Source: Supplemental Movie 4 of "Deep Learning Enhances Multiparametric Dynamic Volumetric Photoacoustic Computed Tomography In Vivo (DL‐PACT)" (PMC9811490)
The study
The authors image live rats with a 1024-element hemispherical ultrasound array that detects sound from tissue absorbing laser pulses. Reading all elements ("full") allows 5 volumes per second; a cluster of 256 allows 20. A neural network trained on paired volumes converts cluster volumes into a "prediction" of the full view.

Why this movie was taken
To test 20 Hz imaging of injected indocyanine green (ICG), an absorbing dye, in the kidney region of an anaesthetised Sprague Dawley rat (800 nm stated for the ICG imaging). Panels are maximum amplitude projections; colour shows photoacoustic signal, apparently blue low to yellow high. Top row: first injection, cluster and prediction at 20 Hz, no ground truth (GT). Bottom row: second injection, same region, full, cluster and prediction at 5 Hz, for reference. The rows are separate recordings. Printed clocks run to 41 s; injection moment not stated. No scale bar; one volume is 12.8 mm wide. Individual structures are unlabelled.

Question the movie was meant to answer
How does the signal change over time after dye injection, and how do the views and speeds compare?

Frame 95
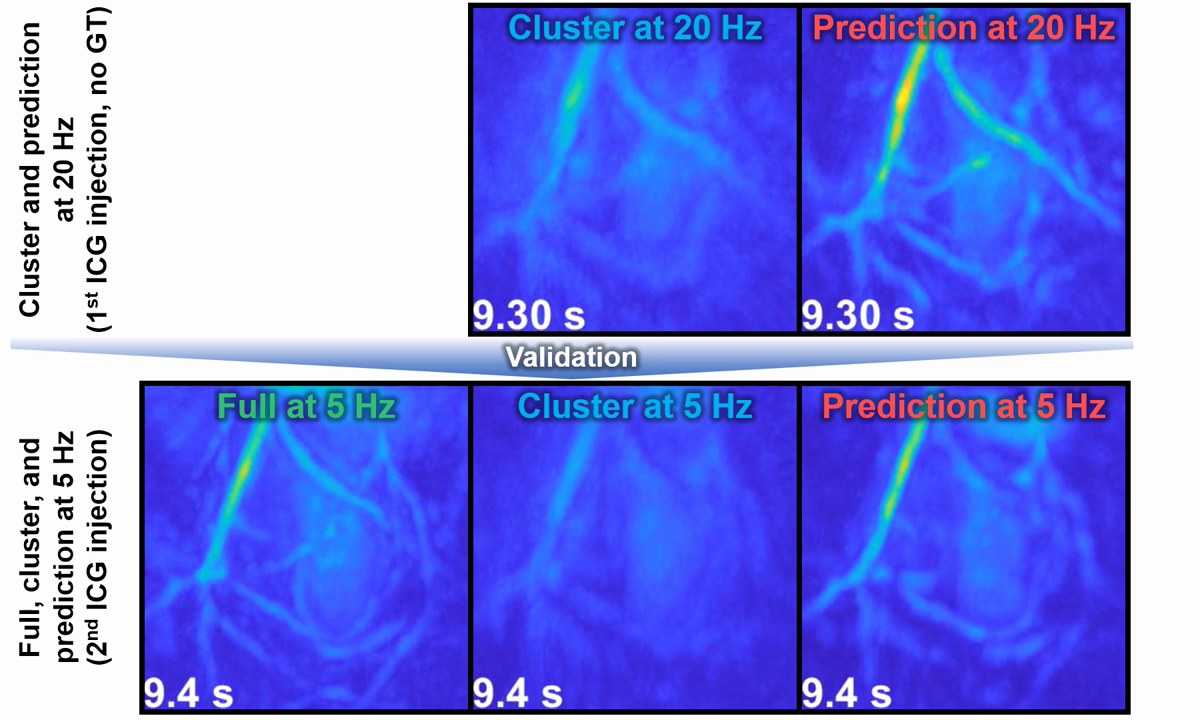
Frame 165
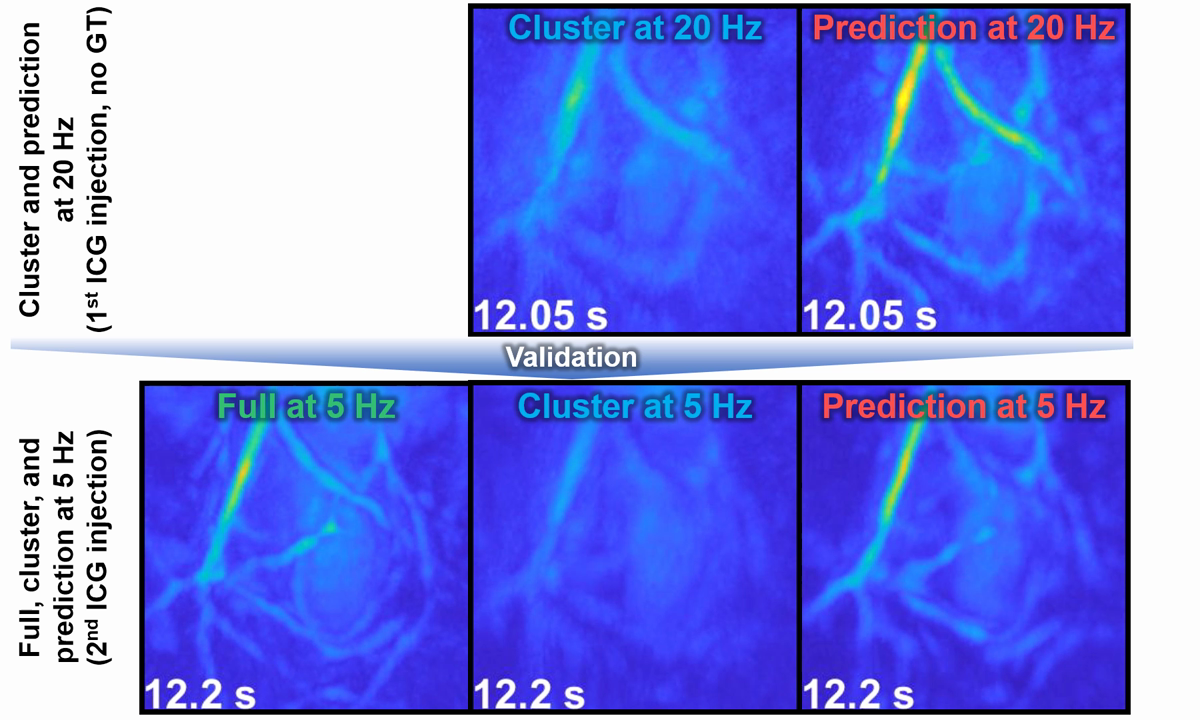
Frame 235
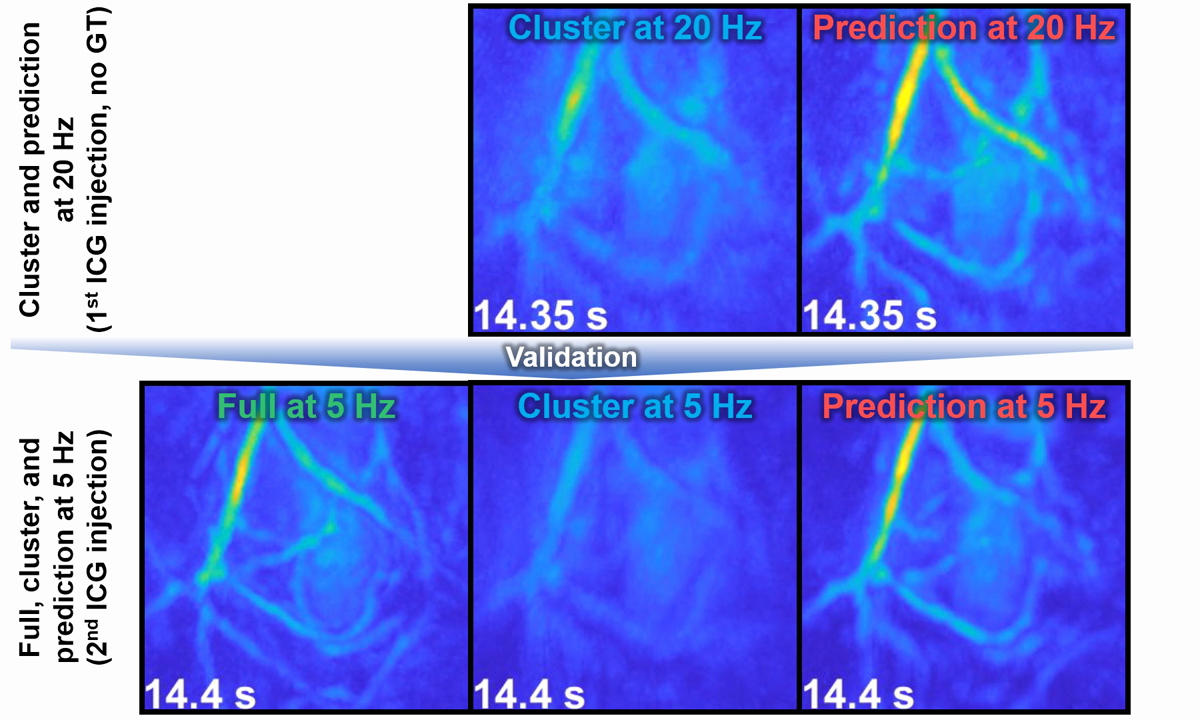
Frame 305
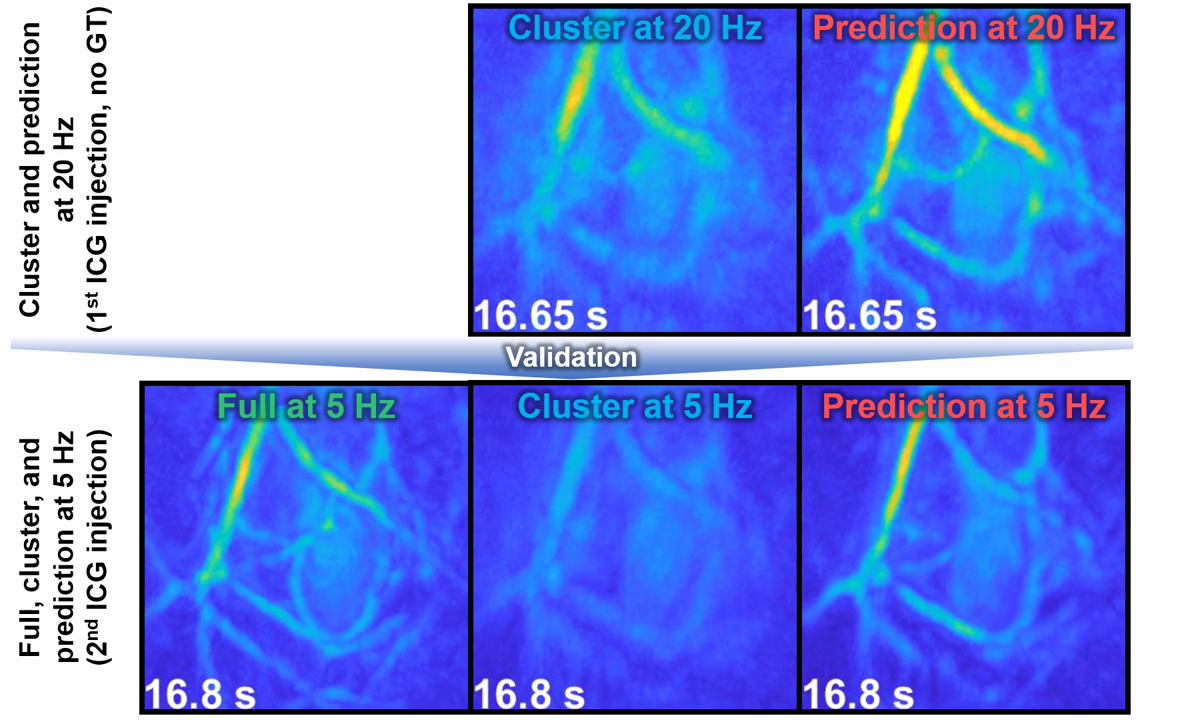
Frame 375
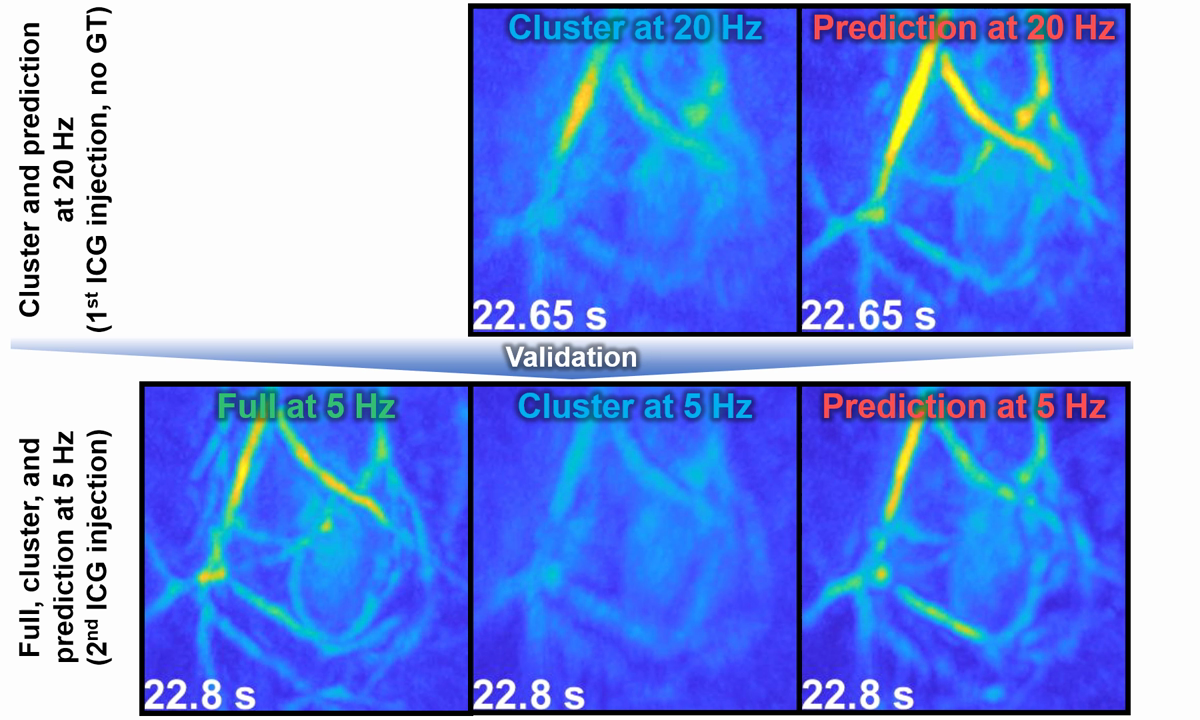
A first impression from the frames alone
One vessel fills about 3-4 s after its neighbours following both injections. Seen: after the first injection the descending vessel and the bright knot beside the oblique vessel start near 9-10 s and peak last, near 23 s. After the second injection the vessel starts near 17 s, while the other vessels start near 12-13 s. The lag begins before either lasting body shift and also appears in the cluster views, so neither the network nor the shifts created it. Known: capillary transit makes veins fill after arteries. Inference: the descending vessel may be a draining vein or a longer supply path. Greater depth, or a detection threshold in a weakly illuminated vessel, could imitate a lag.

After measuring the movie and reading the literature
A vessel takes up dye late, size uncertain
After each of two dye injections into a rat, one vessel and the tissue around it brightened roughly three seconds later than neighbouring vessels, but the delay shrank to between zero and two seconds in most views once the surrounding signal was subtracted.

A rat was injected twice with an absorbing dye while the kidney region was imaged. The first reader saw one vessel fill 3-4 s after its neighbours both times.

The test that most weakens this comes first. When the signal beside the vessel is subtracted, its delay falls from about 3 s to 1.3-1.7 s in three panels, to zero in the cluster view of the first injection, and stays at 3.3 s in one prediction panel. The surroundings are late too, so part of the lag belongs to the region rather than to the vessel alone. Depth, oxygenation and flow direction, which would identify a vein, cannot be tested from these projections.

The raw lag is real as a measurement. I converted display colours to numbers, registered the panels and followed each vessel. Before the lasting body shifts, the descending vessel trails the oblique vessel by 2.7-3.7 s in 2 of 2 injections and 5 of 5 panels, while two arcs and halves of the oblique vessel show almost none. Implanted delays are recovered. The full and cluster views show it, so the network did not create it.

Details need correcting. The right-hand continuation is also late, so this is not one vessel. The knot is intermediate and unreliable after subtraction. Onset after the second injection is nearer 14.6-15.8 s than 17 s, and half-rise lags are only 1-2 s. The late peak is weak evidence, because the animal had shifted and the trunk peaks at a similar time in the cluster view.

A display floor hiding 20-30% of the rise could imitate the raw lag, but a right arc with much lower contrast is not late. I favour a real difference in arrival or smearing, at about 70%. A pure delay and a slow smear fit almost equally well, so capillary transit into a vein, a longer supply path and late surrounding tissue all remain open.

The source paper plots one vessel and the kidney for this experiment (Fig. S14). For its other dye movie it plots two vessels with plainly different onset (Fig. S13) and maps time to peak (Fig. 3e); I measure arrivals of about 4 s and 7-9 s there. Arrival-time maps of dye in mouse brain already show a large vein peaking after cerebrum. What is left is an ordinary instance of dye reaching different vessels at different times.

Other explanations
1. Regional signal: late tissue perfusion, blur or overlying vessels in the projection, which adds a late component to an ordinary vessel; about 15%. For: the flanks are late, and subtraction shrinks the lag. Against: the full-view vessel gain is mostly its own (0.36 raw, 0.31 subtracted) and its early fraction stays below that of the oblique vessel (0.22 v 0.35).
2. Display floor, about 8%. Hiding 20-30% of the rise mimics about 3 s. Against: the vessel stands 0.15-0.18 units above its flanks before dye in full and prediction panels, while the right arc, at 0.02-0.03, is not late.
3. Nonlinear display, about 4%. A power of roughly 1.5-2 mimics the lag, but weak arcs are not delayed.
4. Body shift, about 2% for onset; it probably affects peak times.
5. Network artefact, about 1%: the raw lag is in the full and cluster views.
A longer arterial supply path is not excluded and sits inside the best explanation.

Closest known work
Nearest, opened: PMC3485229, tail-vein ICG in mice with arrival-time maps; first peak over cerebrum precedes that of the large vein and muscle, and a supplementary figure compares arteries, capillary regions and veins. Same principle; differs in organ, species and fluorescence method. PMC9811490 (source, opened): Figs. S13 and 3e show different ICG timing between vessels of the rat kidney region; no lag measured, no vein named. PMC4486932 (opened): volumetric optoacoustic ICG delay between heart ventricles, 1.24 +/- 0.35 s, mouse. PMC5909364 (opened): photoacoustic ICG curves of mouse organs and vena cava, no lag between vessels. PMC12627095 (opened in passages): photoacoustic pulse-wave phase delay across vessels, a different signal. Left as new: only that a lag recurs in this vessel across two injections.

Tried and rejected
Flank subtraction weakened the lag and is reported above; it also made control curves noisier. Flow direction from segment delays was inconsistent. A late strip left of the trunk, suggested by the full-view pixel map, failed the region test in 4 of 5 panels. Left-branch values in cluster view 1 and full view 2 are contaminated by the syringe icon. Trunk values are limited by colour saturation; many 5 Hz frames are repeats. Peak order was rejected because of the body shift and trunk behaviour. Eight literature queries found no body-wall photoacoustic match, which is weak evidence of absence.

